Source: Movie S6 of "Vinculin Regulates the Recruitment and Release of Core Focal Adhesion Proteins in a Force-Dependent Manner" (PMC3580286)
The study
The authors express normal and altered forms of vinculin, a protein of cell-matrix adhesions (focal adhesions) that links the talin-integrin complex to actin, and test what its activity does to adhesions, migration and responses to force.

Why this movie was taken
To compare living vinculin-deficient mouse embryonic fibroblasts (MEFvinKO) with and without re-expressed vinculin, plated on 5 µg/ml laminin. Four panels show different cells. Top left: no vinculin, with paxillin-GFP (green, adhesion marker) and LifeAct-mRFP (red, F-actin). Top right: full-length vinculin-GFP. Bottom left: vin880-GFP, lacking the C-terminal actin-binding tail. Bottom right: vinT12-GFP, a constitutively active full-length form. In the last three, green is the vinculin construct itself. GFP is imaged by TIRF (near the substrate), LifeAct by epifluorescence. There are 121 frames; the printed clock runs 00:00 to 04:00, probably hours:minutes, so about 2 min per frame. No scale is given.

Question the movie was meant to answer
Do cell shape, protrusion, movement and adhesions differ between cells without vinculin and cells expressing each form, and how?

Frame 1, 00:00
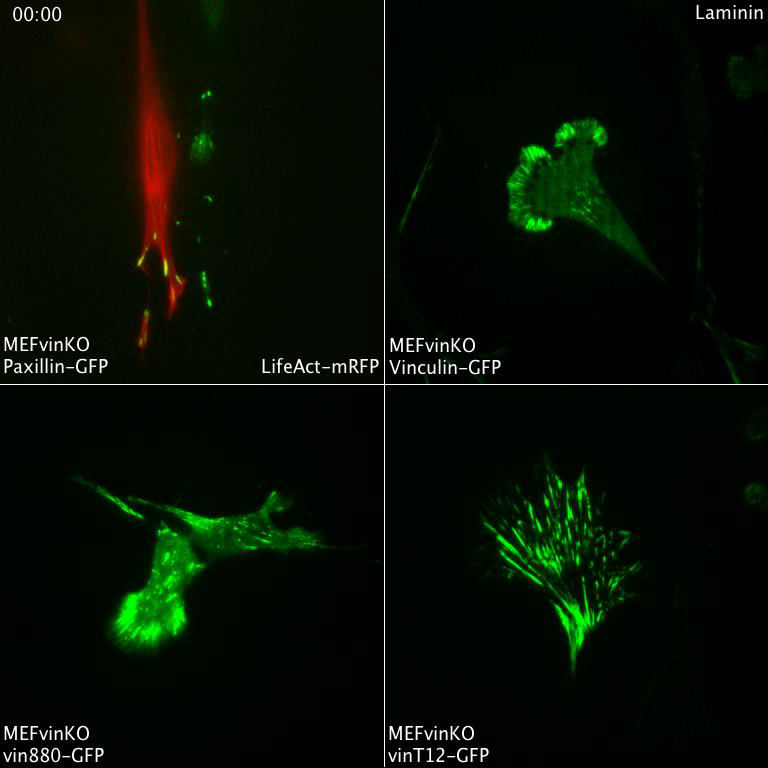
Fibroblasts crawl by pushing out actin-rich lamellipodia, anchoring them through integrins, here laminin-binding ones, and pulling on those anchors with actomyosin. Talin connects integrin to actin. Vinculin, once its head-tail autoinhibition is released, binds talin through its head and actin through its tail, reinforcing the link. The four panels test which of these functions a cell needs: no vinculin, normal vinculin, a head that lacks both the actin-binding tail and the autoinhibition it provides (vin880), or a full-length form that stays open (vinT12). In other work both vin880 and vinT12 enlarge adhesions by binding talin [PMC3526775], so they differ mainly in the tail.

The cells already differ. Without vinculin, the LifeAct-labelled cell is a narrow spindle with lengthwise actin bundles and no broad lamellipodium; paxillin marks a few adhesions in its thin, forked end. A neighbour shows scattered paxillin but little LifeAct, probably because it expresses little of that reporter. The vinculin cell is polarised, with short radial adhesions packed along a two-lobed front and a tapering, adhesion-poor rear. One vin880 cell also has a broad, adhesion-rich front while its neighbour is elongated, so the head alone can still enter adhesions. The vinT12 cell is covered in long adhesions converging on its narrow end, which suggests they persist and mature under tension. One frame cannot show turnover or movement, and each condition is represented by only one or two cells.

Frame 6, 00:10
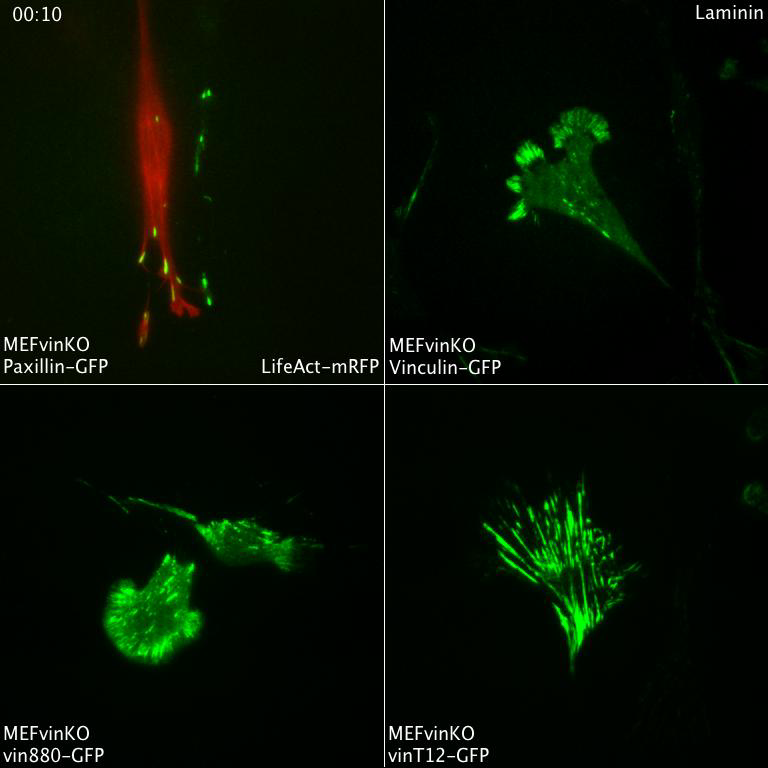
The cells are now remodelling at very different rates. The vin880 cells change most: the broad one pulls its rear away from its neighbour while its front spreads, rounding up with radial adhesions around much of its edge. The neighbour withdraws a side branch and its thin extension fades, while adhesions brighten under its compacting body. Losing vinculin's tail therefore does not stop this cell forming or releasing adhesions, probably because talin and other linkers still couple integrins to actin.

The vinculin cell advances one lobe while the other splits into smaller fans, as if the two compete for protrusion. Its rear tip stays anchored. Without vinculin, the spindle's main adhesions barely move, but one branch pushes out a small LifeAct-rich fan with little paxillin, so actin assembly there outpaces visible adhesion. The vinT12 cell keeps nearly the same adhesion array, losing only some outer tips, consistent with open vinculin stabilising the talin-actin link. Ten minutes is too short to judge net migration.

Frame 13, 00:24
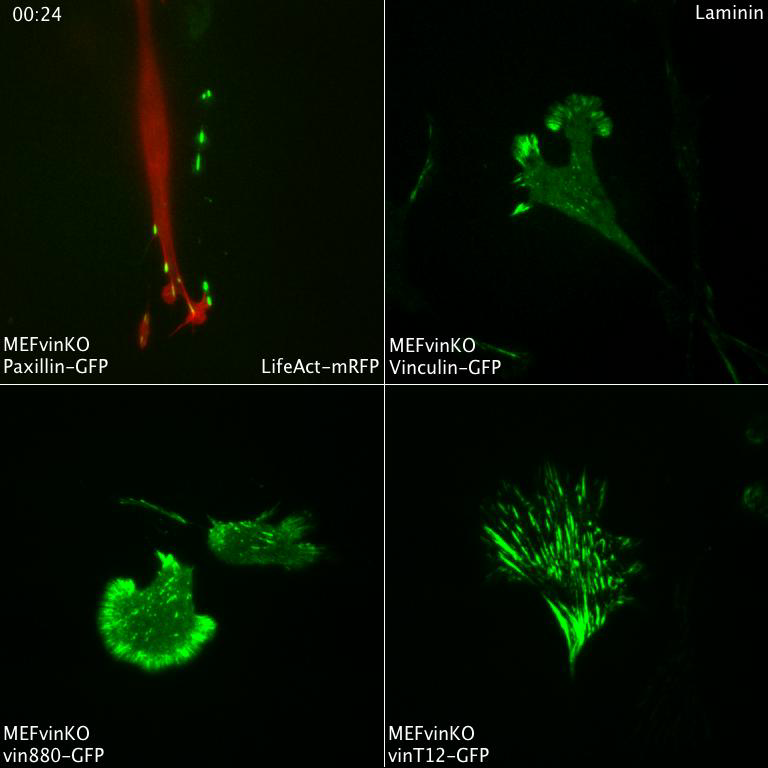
The broad vin880 cell has polarised rather than continuing to round up: a crescent of short radial adhesions spreads along the side facing away from its neighbour, while its rear narrows to a few adhesions. The neighbour advances the opposite way and its front splits in two. Its trailing process now looks separated from the body, though a thin link may persist outside the TIRF layer. Without vinculin's tail, these cells still coordinate protrusion with rear release.

In the vinculin cell, the upper lobe creeps forward while the lower fans shrink, fitting the suggested competition, and adhesions along the body fade. The vinculin-null spindle loses one fork and its paxillin adhesions shrink; its actin-rich tip repeatedly changes shape with little advance, perhaps because new protrusions are poorly anchored.

The vinT12 cell is less static than I implied: long adhesions break into shorter ones and new tips appear along the fan, but its converging base holds.

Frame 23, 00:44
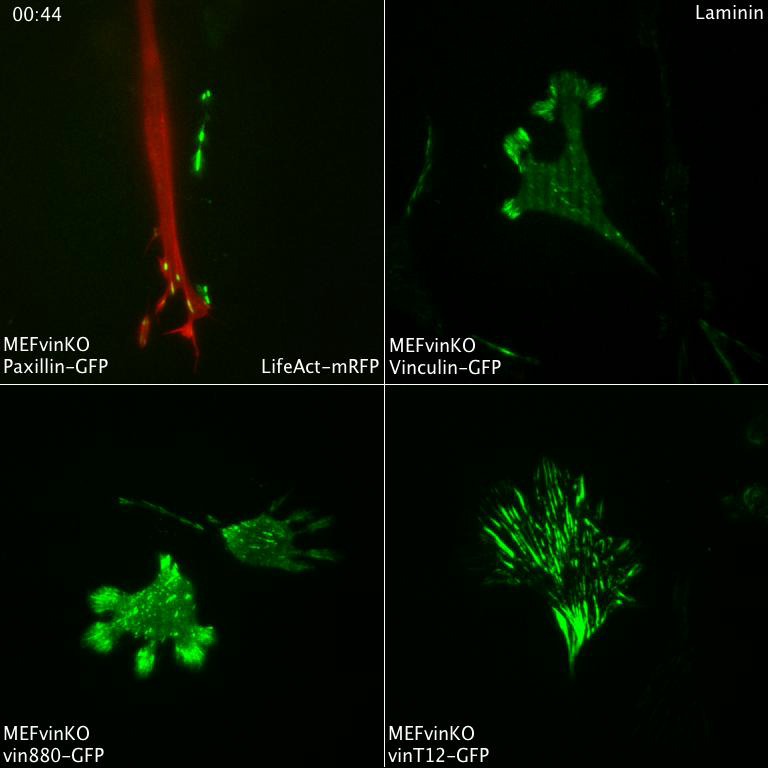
The broad vin880 cell breaks up its single front. Notches open first along the edge opposite its rear, then spread around the crescent until about five adhesion-packed lobes remain. The lobe ends hold or advance slightly while the edge between them retracts, so protrusion is probably failing locally as contraction pulls in poorly anchored stretches; actin is unlabelled here. The neighbour's front similarly divides into fingers as its body moves away from its tail. A short adhesion now lies in part of the gap, but the tail itself stays where it was and no near-substrate link is restored, so vinculin's head is holding an adhesion in place without visible connection to the body.

The vinculin cell also splits the fan on its advancing upper lobe, so splitting is not unique to tail-less vinculin. Its lower fans persist and one re-forms as a compact cluster, weakening my competition idea.

The vinculin-null spindle pushes a new branch from its shaft to the LifeAct- and paxillin-containing remnant left beyond the lost fork, and visibly rejoins it. An abandoned anchor can therefore be reused. Its tip swaps a blunt end for a thin actin spike. The vinT12 cell only reshapes its fan margin, keeping its base.

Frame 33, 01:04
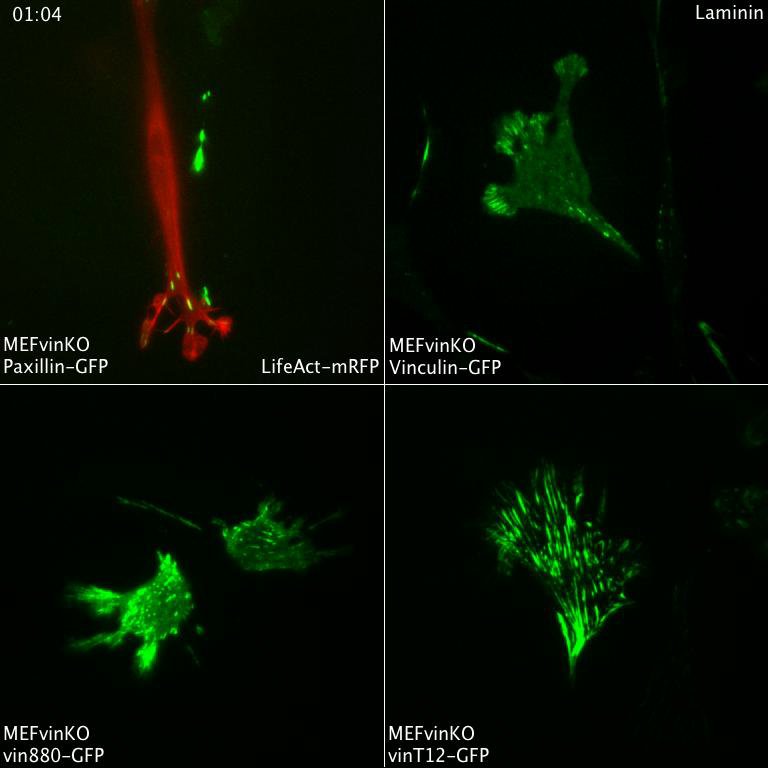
The broad vin880 cell is choosing between its lobes. Two lobes on one flank lengthen into splayed, adhesion-rich fingers, while the lobe on the opposite flank thins to a stalk and collapses to small adhesion remnants. This releases that flank, probably because contraction outpaces adhesion renewal there. The neighbour's front fingers fade as it sprouts a new lobe at right angles, so tail-less vinculin does not prevent reorientation.

The vinculin cell's upper lobe loses its side fans and becomes one fan on a narrow stalk, while its lower fans broaden with fresh radial adhesions. This revives my competition idea, despite the weakening at 00:44. Its rear tip, previously anchored, shortens slightly.

The vinculin-null tip opens a broad LifeAct-rich fan by 00:54, collapses to spikes by 01:00, then forms rounded fans. Paxillin stays mainly at their base, supporting vigorous but poorly anchored protrusion.

The vinT12 cell draws in part of one fan flank; its base still holds.

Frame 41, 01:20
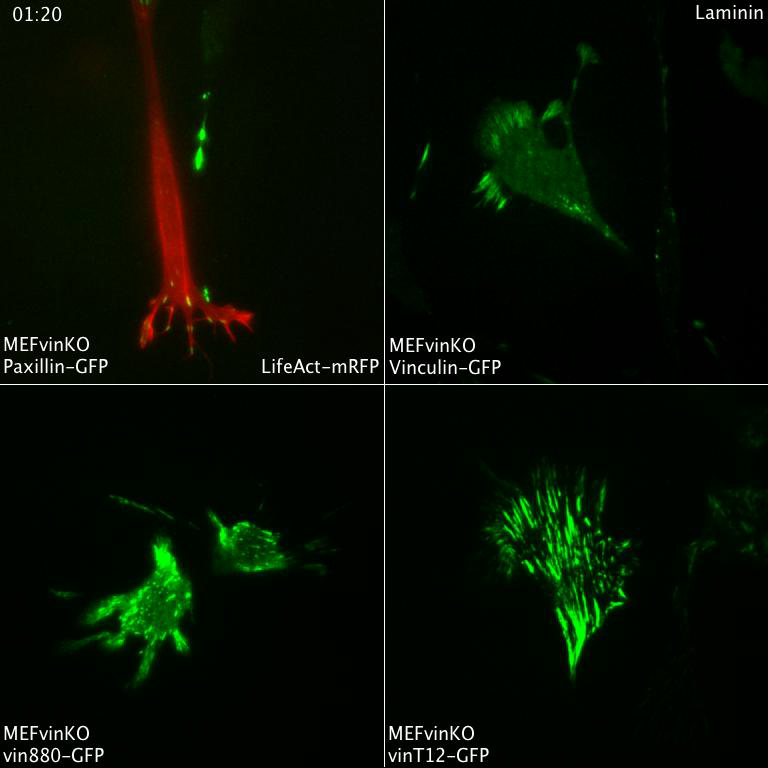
The vinculin cell is steering by moving its adhesions from one front to another. Its lower fans merge into one broad front packed with radial adhesions, while the upper lobe's stalk thins and its fan shrinks to a remnant. This supports competition between lobes, though a small new fan sprouts beside the failing stalk. The lowest fan's edge gives way to a few coarse, splayed adhesions, probably pulled by contraction.

The vin880 cells lose hold instead. The broad cell withdraws one finger I had seen lengthen, stranding adhesions at its former tip, while the lobe facing its neighbour strengthens. The neighbour's right-angle lobe retracts by 01:10, so that reorientation was not sustained; its body then compacts, leaving remnants behind.

In the vinculin-null spindle, the thick cell body shifts toward the forked tip, which barely advances. Its central fan collapses to a spike while a side fan re-spreads, so weak anchorage can still support body movement.

The vinT12 cell largely keeps its adhesion array.

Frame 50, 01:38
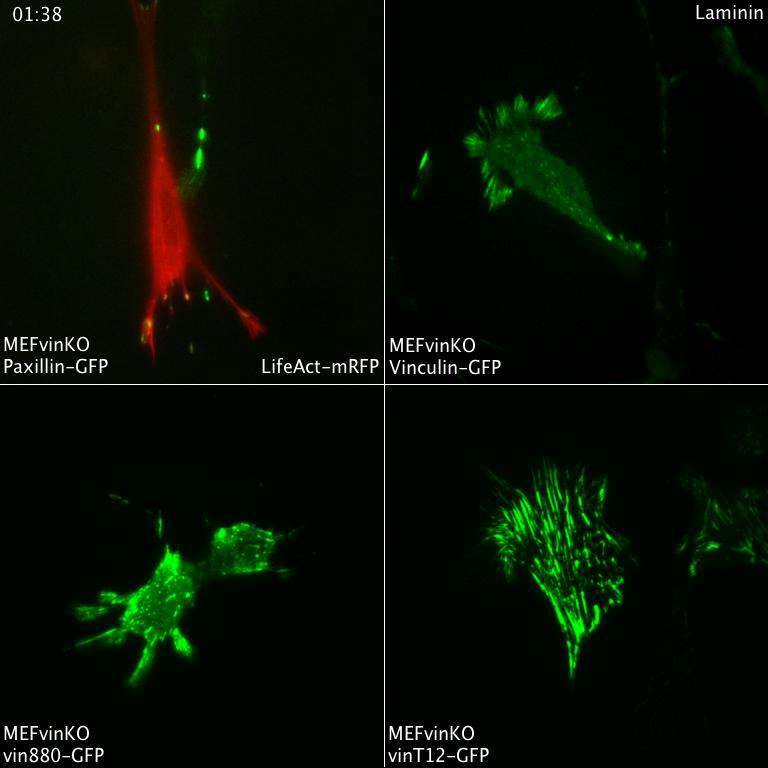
The vinculin cell completes its shift to one front. The failing stalk retracts by about 01:32, and the small fan beside it spreads and joins a crescent of radial adhesions on the leading side. This supports competition between lobes. The body narrows, but the rear extends slightly and gains adhesions, so the cell lengthens rather than releasing its tail.

The vinculin-null spindle loses its middle branches. LifeAct withdraws from the central spike, leaving a paxillin spot beyond the actin edge, as expected if the actin link fails before the adhesion disassembles. One side branch pulls into a thin, straight strand, probably under tension, so its small tip must hold some load.

The two vin880 cells meet. The neighbour loses its pointed extension and re-spreads, sending a dim, adhesion-poor sheet toward the broad cell until the two touch by about 01:36; the earlier compaction was therefore temporary. The broad cell first extends its strengthened lobe toward the neighbour's abandoned tail, around 01:24–01:28, then retracts it by 01:32, again stranding adhesions.

The vinT12 fan persists. Its base still anchors but with thinner, sparser adhesions, so even active vinculin permits turnover there.

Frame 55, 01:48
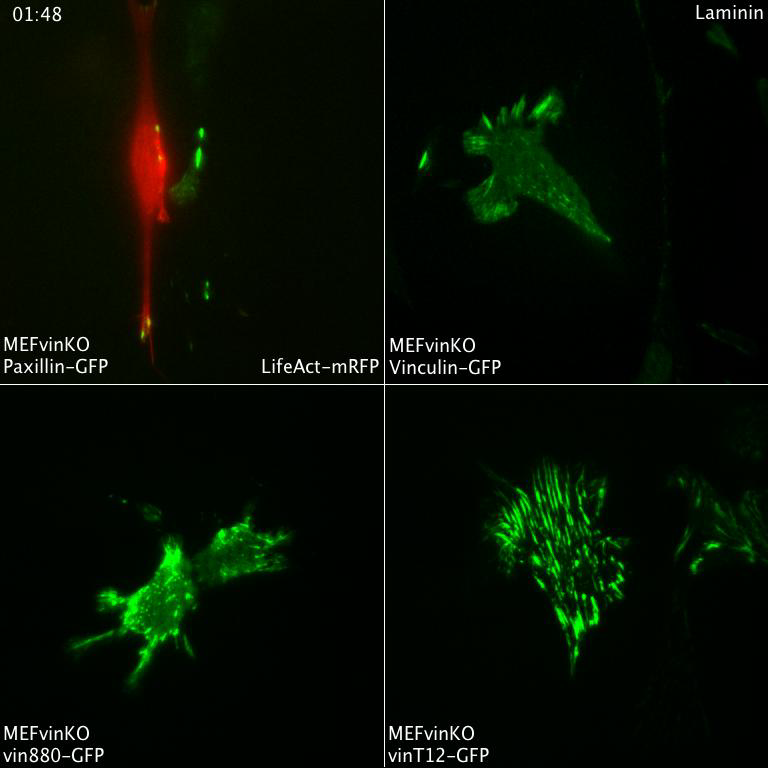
The vinculin-null spindle loses its grip on one side. Its body first draws back from the forked end, reversing the shift I noted at 01:20, while the side branch thins under load. Between 01:46 and 01:48 that branch lets go, leaving a LifeAct stub beside the body and a faint trace at its former tip. So sudden a loss suggests elastic recoil after its small adhesion failed. Paxillin spots remain where middle branches withdrew, and one straight process still anchors this end.

The vinculin cell releases its rear: the tip adhesions vanish by about 01:44 and the tail shortens. At the front, a coarse-adhesion fan re-spreads into a rounded lobe with finer adhesions, then a deep notch separates it from the rest. The single front I described at 01:38 was therefore temporary.

The vin880 neighbour, still touching the broad cell, turns its rounded body into a spiky, adhesion-tipped front facing away from it; the broad cell's fingers thin or shorten. The vinT12 base gives up about 40% of its bright adhesion area in these ten minutes, first along one flank and then at its tip, while the fan holds. Active vinculin therefore does not prevent quick local loss of an adhesion cluster.

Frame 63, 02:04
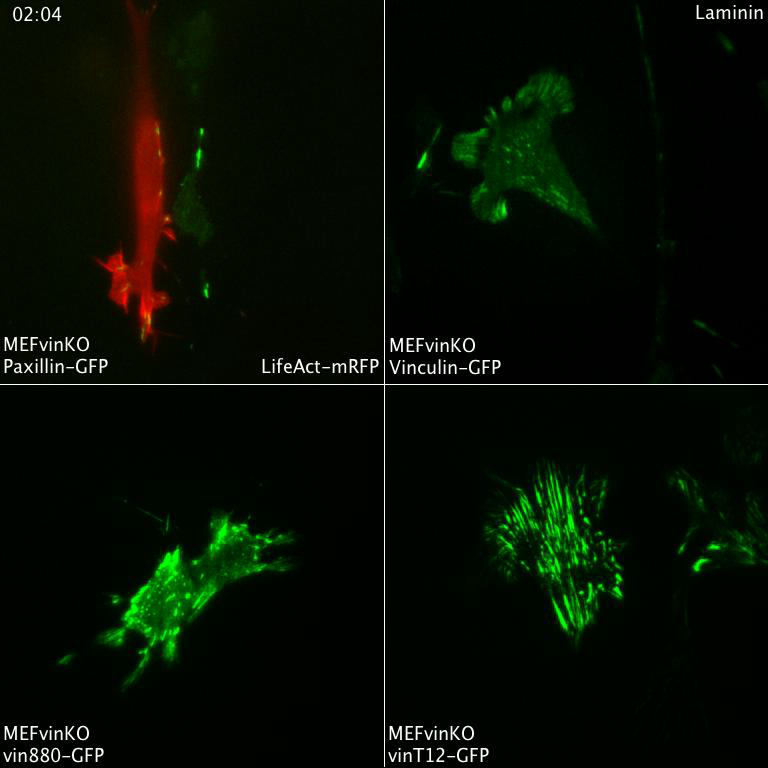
The vinculin-null spindle rebuilds its front from the side of its surviving process. The recoiled stub flares into a small LifeAct ruffle at 01:50 and collapses within minutes. A new protrusion then opens on the opposite side, swinging between fan and spikes from 01:56 to 02:04. Only faint paxillin lies near its base, again fitting weak anchorage, yet the body thickens toward this end, probably drawn along the tip adhesions that persist.

In the vinculin cell, the upper lobe spreads into a rounded fan of radial adhesions while the rear draws in. The lower lobe coarsens into splayed adhesions, then rounds into a smaller fan, so advance and partial retraction alternate there.

The broad vin880 cell briefly extends a process along the line of its neighbour's abandoned tail, around 01:50–01:52, then retracts it, and one finger strands its tip. Adhesions lengthen along the edge it shares with its neighbour, perhaps as the two pull on each other.

The vinT12 base loses its outermost tip between about 01:50 and 02:00 and shortens, its remaining adhesions bunching closer to the body, so this anchor partly releases while the fan holds.

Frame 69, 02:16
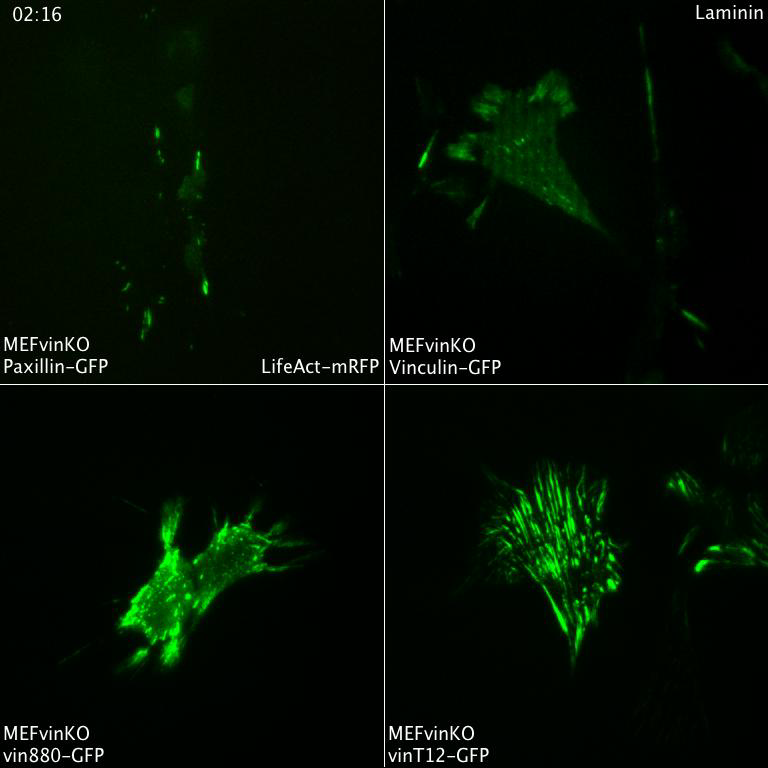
The vin880 cell repolarises: between about 02:10 and 02:16 it pushes a process tipped with splayed adhesions from its upper edge, while its lower fingers shorten into compact clusters and a stranded adhesion fades. This outgrowth has lasted longer than the one retracted earlier.

The vinculin cell moves its hold upward. Its lower lobe collapses to a narrow stalk ending in coarse adhesions, probably under tension, while a second fan of radial adhesions spreads beside the upper lobe. Its rear still anchors and even lengthens slightly.

In the vinculin-null spindle, the body widens and crowds toward the tip, whose paxillin adhesions persist while the side fan collapses to spikes. The opposite, trailing process thins and its fork deepens over weak paxillin spots, so the cell is probably straining its rear anchor. A side protrusion reaches the dim neighbour, whose near-substrate signal splits there, perhaps because the protrusion lifts it locally. LifeAct's abrupt absence at 02:16 is probably a missing channel, as paxillin is unchanged.

The vinT12 base narrows but extends again on long converging adhesions, so it had only partly released.

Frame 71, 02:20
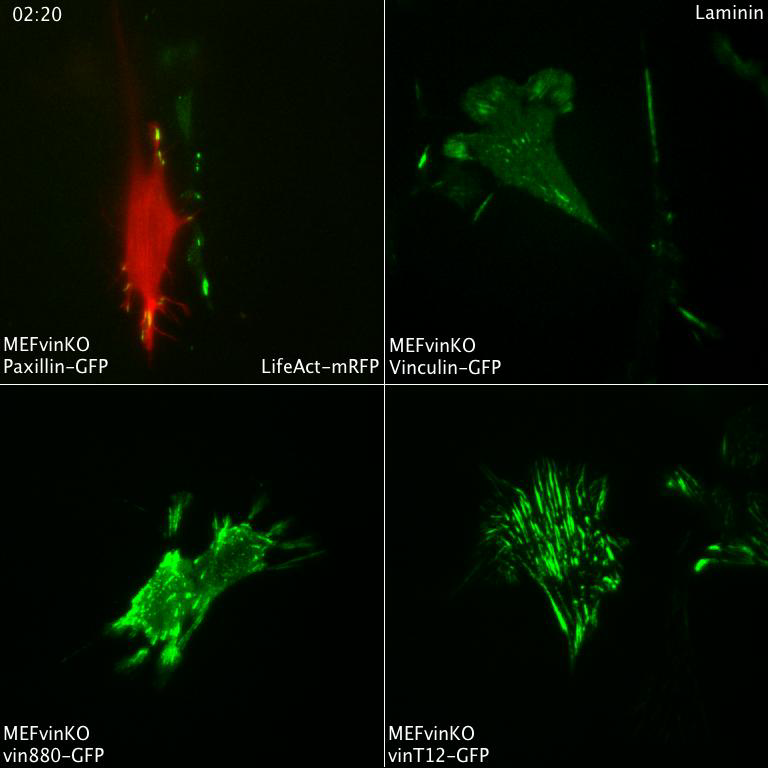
The vinculin-null spindle starts to let go of its rear. LifeAct is back, confirming a missing channel, and one arm of the forked trailing process, still attached at 02:14, is gone by 02:18; only faint paxillin spots mark its former anchor and the other arm has thinned. Releasing this end should let the body follow its front. There, spikes flare on both sides at 02:18, then one side withdraws by 02:20 while tip paxillin holds. The dim neighbour's near-substrate sheet shrinks, leaving small adhesions.

The vinculin cell renews its upper front while giving up its lower hold. Its two upper fans change from splayed streaks to smooth, rounded lobes of finer vinculin signal, and the left lobe rounds too, as expected if fresh protrusion lays down new small adhesions. The lower stalk fades, leaving only a thinned adhesion apart from the body, so it has probably released or is close to it. A dimmer cell spreads a thin pad beside it.

The vin880 cell may be losing its new process. Vinculin-head signal disappears along its base while the tip adhesions stay put, leaving a gap, although a link above the TIRF layer could persist. The persistence I noted at 02:16 may therefore be ending.

The vinT12 array scarcely changes, fitting its slow turnover.

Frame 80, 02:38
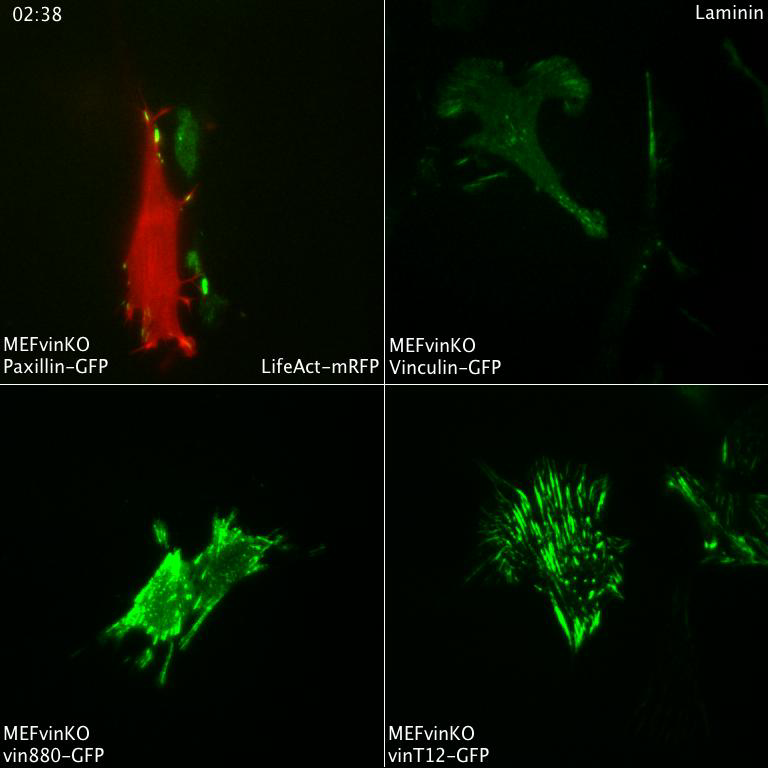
The vinculin cell consolidates its leading edge while its tail changes role. The left lobe and upper fans merge into one broad front by about 02:32, then a central notch leaves two crescents edged with radial adhesions. The body narrows, and the tapered rear opens into a small rounded pad of fine vinculin adhesions, so the tail is probably protruding or re-anchoring rather than releasing. The last adhesion of its old lower hold shrinks away by about 02:26. The dimmer cell's pad spreads over that ground and lays down new streaks at another angle, so these are probably not this cell's hold.

The vinculin-null spindle gives up its old rear: the remaining trailing strand thins until it is barely visible, and the spindle now ends on stronger paxillin adhesions nearer the body, where short actin spikes sprout. Its front opens a LifeAct fan, forks again, then settles into a broader end with little paxillin at its outer edge. Its dim neighbour loses the small adhesions linking its ends and contracts into an oval, leaving one strong adhesion behind.

The vin880 cell's stranded upper tip shrinks away in place by about 02:36. Meanwhile the cell pushes a second, shorter process beside it from about 02:28, and this too loses signal at its base by 02:36. Its neighbour's far fingers also withdraw.

The vinT12 cell keeps its fan, while its base shortens slightly.

